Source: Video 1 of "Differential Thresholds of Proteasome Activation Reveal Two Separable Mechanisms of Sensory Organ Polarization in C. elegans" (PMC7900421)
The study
The authors film living C. elegans embryos with a spinning disk confocal microscope to ask how the sensory organs of the head and the mouth take shape, and what the proteasome activator RPN-6.1 does in this.

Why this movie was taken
It is part of the basic description of normal embryos, from lima bean to 1.5-fold stage. Embryos are wild type (labelled N2) and carry the apical polarity marker PAR-6 (green), which labels the pores of sensory organs and the apical surfaces of tubular organs. Left panel: dorsal/left side view. Right panel: anterior (head-on) view. White arrowheads: pores of the amphids (AM), a left-right pair of head sensory organs. White outline: intestine, according to the legend. Circles, when shown: deirid pores (anterior), excretory pore (ventral) or phasmids (posterior). Frames are probably maximum projections of confocal stacks. The printed clock runs from 00:00 to 01:56, read as h:min, about 4 min per frame. Scale bar 5 µm.

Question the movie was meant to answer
Where are the PAR-6-marked structures over this period, and do their positions or shapes change relative to one another?

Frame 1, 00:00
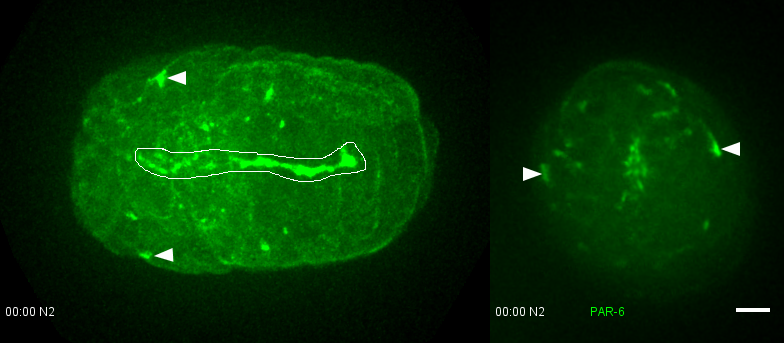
This C. elegans embryo, around lima bean stage, is building its sensory organs and digestive tube while the epidermis encloses the head and the body prepares to elongate. PAR-6 works with PAR-3 and the kinase PKC-3 to define apical surfaces, so its signal marks where cells gather their apices around a pore or future lumen. From other work, each amphid bundles twelve sensory neurons with a sheath and a socket glial cell; the dendrite tips gather in a rosette, attach to the migrating epidermis and are towed forward, so dendrites lengthen behind anchored tips (PMC6400498). This wild-type movie sets the normal course against which loss of RPN-6.1 can be judged.

The two amphids have already concentrated PAR-6 into apical foci, compact in side view and short streaks head-on, about 25 µm apart on the flanks and still behind the anterior tip. The gut primordium has polarized toward its midline, where PAR-6 forms a nearly continuous strip posteriorly but breaks into patches anteriorly. The strip is about 17 µm long, close to the bean-stage intestine measured elsewhere (16.5 µm; PMC8245128), so the patchy part, though inside the outline, is probably pharynx. Head-on, the central PAR-6 is an elongated cluster of puncta, probably pharyngeal apices not yet organized into a mouth opening. Smaller, roughly paired foci farther back probably belong to other organs, but I cannot assign them.

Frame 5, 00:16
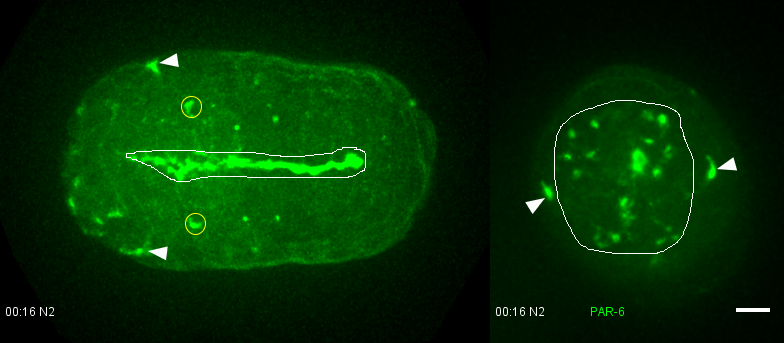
Organ precursors are drawing scattered apical domains together into shared pores and lumens. The clearest step is along the gut: the anterior, probably pharyngeal patches thicken and join the posterior strip, with the gap closing mostly between 00:08 and 00:12, so PAR-6 now runs almost unbroken along the midline. Neighbouring cells are probably aligning their apices to make one continuous surface, by local PAR-6 recruitment, cell movement or both. This does not show an open lumen.

The circled pair behind the amphids can now be assigned to the deirids. Their PAR-6, loosely clustered at first, becomes more compact, as expected if the neuron and glia of each organ gather their apices at a common pore. From 00:04 the pair also moves apart, from about 16 to 18 µm, while head width stays the same; the organs may be carried outward with the lateral epidermis, which is unlabelled.

Head-on, streaks resolve into discrete foci around a brighter midline cluster, and foci also sharpen along the anterior margin. These are probably other head sensory organs surrounding the developing pharynx and mouth. The amphids stay outside this group; their slight forward shift is hardly more than the head's own, so towing is not yet evident.

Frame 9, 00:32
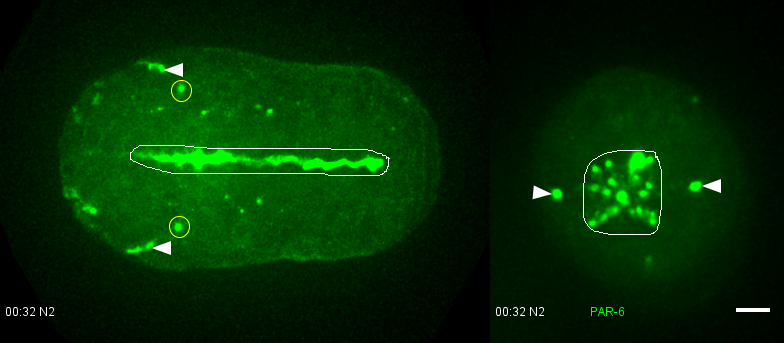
The sensory organ precursors at the front of the head are converging on the future mouth, drawing their apical sites into a compact array. Head-on, the field of PAR-6 foci narrows from roughly 19 to 9 µm across at a fairly steady pace, while the foci stay largely distinct: neighbouring organs crowd together without fusing. The amphids remain outside and approach each other much less, from about 24 to 20 µm, so a change of scale or viewing angle alone cannot explain this. The two groups may be moved differently: in other work, around bean stage, head neurons other than the amphid's move with the constricting, retracting pharynx (PMC7544503). Neither that force nor the epidermis is labelled here.

One midline cluster condenses into a round focus near the array's centre, possibly the future mouth; the larger mass moves to its edge and may be pharynx.

Each amphid condenses from a streak to a spot head-on but stays elongated in side view, without clear forward movement relative to the head tip. The deirids become tight points and keep moving apart, from about 18 to 20 µm, with a smaller forward shift, so unlike the head organs they are not converging. The gut's apical strip straightens, extends posteriorly and thins about 18 µm behind its front, probably near the pharynx–intestine junction.

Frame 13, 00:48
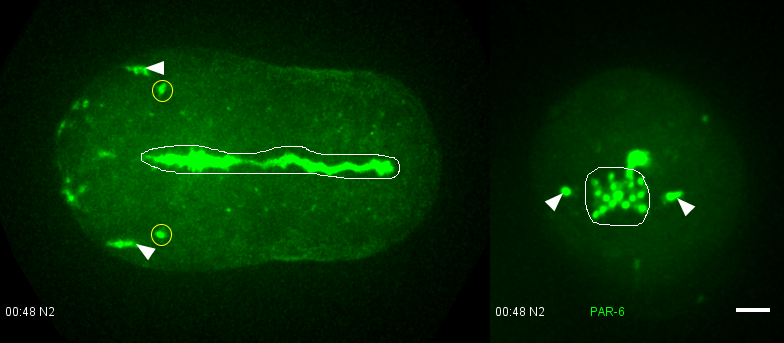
The amphids have now joined the inward convergence head-on, where the distance between them falls from about 20 to 16 µm, a fractional change similar to the narrowing of the inner array. In side view they stay about 26 µm apart, so the panels probably show different embryos or unmatched times. There, the amphids and deirids advance about 2–3 µm while the head tip barely moves, so towing by the spreading epidermis is now plausible: other work places the amphid tips at its leading edge (PMC6400498), as does this study's companion movie with labelled epidermis. The dendrites are unlabelled, so their lengthening remains inferred.

The inner organ precursors keep tightening around the central focus, the likely mouth site, and streaks on the array's flanks resolve into separate beads, as expected if each organ keeps its own pore. The central focus and the large midline mass hold their spacing, so the array contracts away from the mass, leaving only a thin PAR-6 bridge. The mass is probably deeper gut or pharynx.

In side view, a new PAR-6 streak appears on the midline ahead of the gut strip, perhaps foregut cells building the apical surface that will link pharynx to mouth; it has not yet joined the strip.

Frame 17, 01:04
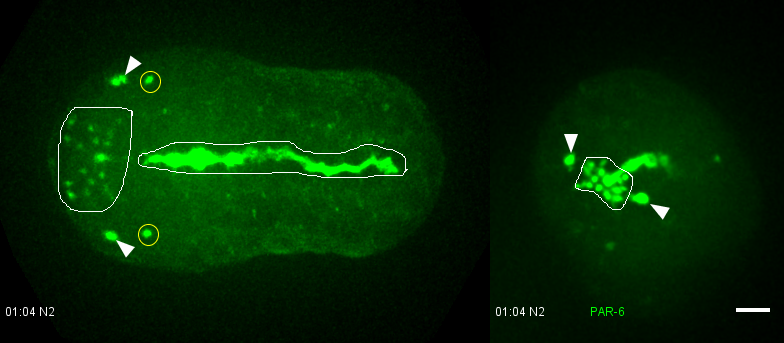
The amphids are closing on the inner organ array while the pharynx's probable apical tract becomes linked to the presumptive mouth. Head-on, the amphid separation falls from about 16 to 12 µm, proportionally more than the array narrows, so their convergence continues at a slightly slower average pace. Amphids and inner foci turn together by roughly 25°, suggesting the head rolls, not that organs change places.

The large midline PAR-6 mass stretches into a rod, and by 01:00 its bridge thickens and merges with the central focus. This strengthens its identification as pharynx, but tilt could overlay separate depths; in side view, probably of a different embryo, a gap still separates the anterior midline PAR-6, now a spot, from the gut strip.

In side view, amphids condense to spots and move forward and medially, from about 26 to 23 µm apart; deirids advance but move slightly farther apart, from about 21 to 23 µm, consistent with regional differences in epidermal movement. More inner foci face the viewer, perhaps through head tilt. Flank indentation suggests body shaping has begun.

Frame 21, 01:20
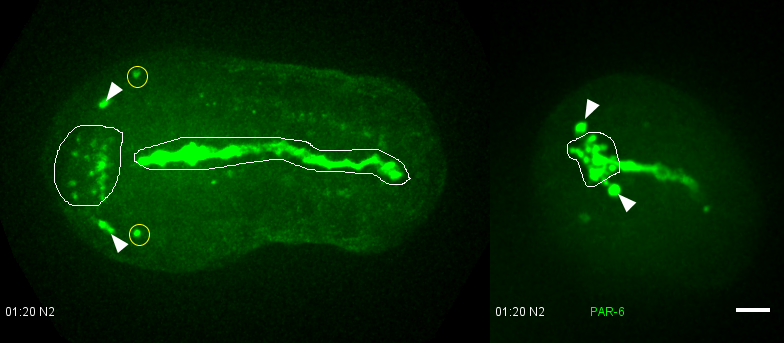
The amphids are still being drawn toward the mouth while the deirids keep their lateral positions. In side view the amphid separation falls from about 23 to 18 µm, but the deirids stay about 23 µm apart even as both pairs advance 1–2 µm. Pore movement is therefore organ-specific, as expected if each pore is attached to epidermis moving differently, though that attachment is not labelled. The inner organs also crowd medially, many aligning in a transverse band.

Head-on, amphid convergence slows (about 12 to 10 µm). Amphids, probable pharynx and two outlying foci all turn by about 35°, confirming a roll of the whole head. The pharyngeal rod stays joined to the central array and roughly doubles in visible length, through growth, tilt or both. From about 01:12 a ring-like widening with a dimmer centre appears partway along it, perhaps apices starting to separate around a lumen, or a looped apical surface seen at an angle.

The gut strip's tail end now curves toward the more indented flank, probably early ventral bending.

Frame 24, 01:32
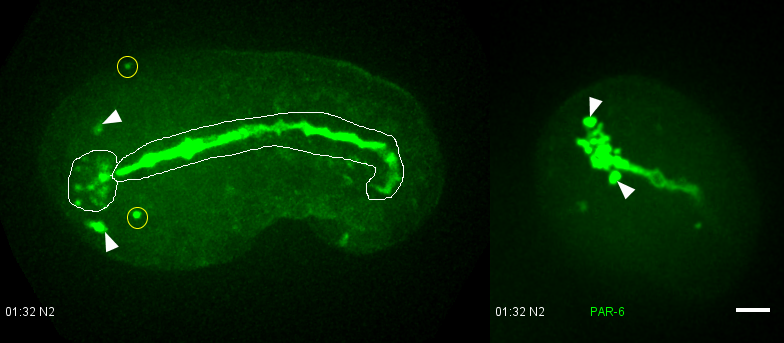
The embryo is bending ventrally as it elongates, while its foregut becomes aligned with the presumptive mouth. The ventral indentation deepens by about 3 µm, the gut strip arches dorsally, and its tail end becomes a hook. The tract's visible length grows from about 39 to 49 µm, partly by elongation and partly because rolling brings the curved tail end into profile. Epidermal actomyosin contraction, known to drive elongation, is probably acting, though it is unlabelled.

In side view, the gut strip extends forward about 3 µm as the inner array contracts from about 12 to 9 µm wide and its front foci draw back; the gap closes gradually and is gone at 01:32. This supports a pharynx–mouth link, but not an open lumen. Head-on, the ring-like widening of the pharyngeal tract persists and is now clearest.

The far-side amphid and deirid dim and shift unequally to their partners, suggesting the body is rolling onto its side. Yet amphid separation falls about 20% (18 to 14 µm) and deirid separation only about 5%, so roll alone cannot explain the amphids' convergence. Head-on, without further roll, the amphids close slowly (10 to 9 µm) until they nearly touch the inner array, whose foci are now hard to separate.

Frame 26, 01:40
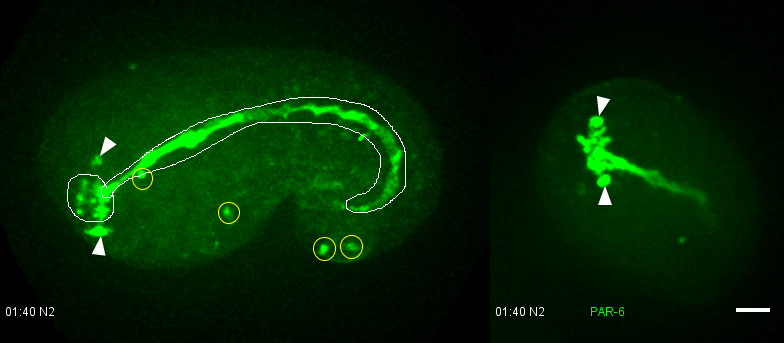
The embryo is rolling toward a lateral view as it bends more sharply. The near-side deirid rises about 5 µm to the gut midline while the excretory pore, first faint, shifts ventrally; near and far surfaces moving oppositely is what a roll about the long axis predicts. The excretory and phasmid pores were therefore probably rotated into view or brought nearer the lens, so their appearance does not date their assembly. The roll also makes the fall in amphid separation (about 14 to 10 µm) unreliable as a measure of convergence: head-on, it barely changes from 9 µm.

The ventral indentation sharpens into a notch, the gut's tail end curls about 4 µm farther forward, and the phasmids travel with the tail. The tract's visible length rises from about 49 to 59 µm, again through elongation and exposure of its curve together.

The pharynx–mouth link persists, its tip inside the oral array, and the tract just behind the mouth narrows to a thin neck, probably foregut drawn out between mouth and pharynx. Midway along, PAR-6 becomes thin and uneven, probably near the pharynx–intestine junction, where it was also thin between 00:32 and 00:48. Head-on, the amphid axis turns about 15° without the pharyngeal rod, so this is not simple roll; tilt or local rearrangement could contribute.

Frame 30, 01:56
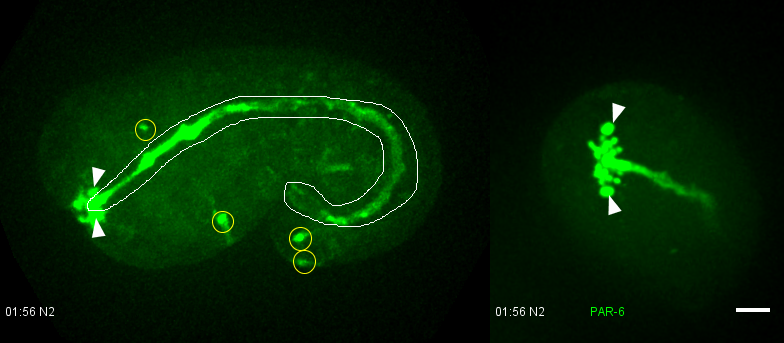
The embryo is completing its roll onto its side while the oral array holds its size and the tail curls under. The near-side deirid crosses from the ventral to the dorsal side of the pharyngeal tract, moving about 7 µm in slowing steps. As this happens, side-view amphid separation falls from about 10 to 3–4 µm, but head-on it stays near 9 µm. That fall is therefore probably mostly rotation, and convergence has largely plateaued, with inner foci still crowded but separate.

The excretory pore's PAR-6 brightens, mostly by 01:48, and a thin tail points toward the ventral surface. This is probably the pore channel turning into profile, perhaps with added PAR-6.

The gut's bright apical strip advances about 4 µm with the bending tail, and the phasmid pair swings nearly 90°. The bright tract's traced length rises from about 59 to 69 µm by 01:48 and then holds; elongation and the roll into profile probably both contribute. Faint paired lines beyond it, probably hindgut, were already visible before being outlined, so they are not newly grown tube. Intestinal PAR-6 becomes dimmer and patchier than pharyngeal PAR-6 while the surrounding tissue signal barely changes, so general fading does not explain it; depth or redistribution over a longer apical surface could. An open lumen remains unproven.

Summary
Organ precursors gather their PAR-6-rich apices into shared pores or continuous tubes, while movements of the head carry these sites toward the future mouth. At 00:00 the amphids lay on the flanks and the gut tract was patchy anteriorly, probably in the pharynx; by 00:16 its patches had joined, and the deirids were compacting and moving apart. From 00:16 to 00:32 the inner head organs crowded steadily into a compact array. Head-on, the amphids followed, mainly between 00:32 and 01:20, then stopped beside it. From other work, migrating epidermis tows anchored dendrite tips (PMC6400498); these movements fit that, but neither tissue is labelled. The probable pharynx joined the presumptive mouth head-on by 01:00 and in side view by 01:32, without proof of an open lumen. From about 01:20 the embryo bent ventrally, probably as epidermal contraction drove elongation, and it rolled onto its side by 01:56, curling gut and phasmids with the tail.

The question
The movie answers clearly that PAR-6 structures change shape and relative position, but only partly by how much. Head-on, amphid separation falls from about 25 µm (00:00) to 20 (00:32), 12 (01:04) and 9 (01:32 and 01:56), while inner foci cluster between them. In side view, the deirids move apart from about 16 µm (00:04) to 20 (00:32) and stay 20–23 µm apart to 01:32 as the amphids converge, so organs move differently. Amphid streaks become spots, and the gut changes from a patchy strip (00:00) to a straight line (00:32) to a hook (01:32, 01:56), its visible length rising from about 33 to 69 µm. Late side-view distances and lengths mix rotation with movement and growth, the two views are probably different embryos, and projection hides depth.

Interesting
The pharyngeal tract shows a small ring-like widening head-on from about 01:12, clearest at 01:32, still visible at 01:44 and no longer distinct at 01:56. Its persistence at one place along the tract argues against noise. It could be a local lumen opening between apices, or a tilted, looped surface. Confidence is moderate for the ring, low for a lumen; unprojected stacks with a membrane marker, or electron microscopy, would test it.

The inner organs converge before most of the amphid movement, within the same head-on embryo. The two groups are probably moved by different forces: in other work, head neurons except the amphid's move with the retracting pharynx (PMC7544503), and in this study's companion movie of RPN-6.1 depletion the inner organs still gather when an amphid stalls. Confidence in the sequence is fairly high, in the cause moderate. Imaging epidermal junctions with dendrites and glia, then laser-cutting candidate attachments, would test this.

Intestinal PAR-6 is dimmer and patchier than the pharyngeal signal by 01:56; at 00:32 both are too close to display saturation to compare. The apical domain may dilute PAR-6 as it lengthens, or the intestine may simply lie deeper. Confidence is fairly high for the dimming, low for the cause; a ratio to another apical marker, corrected for depth, would test it.

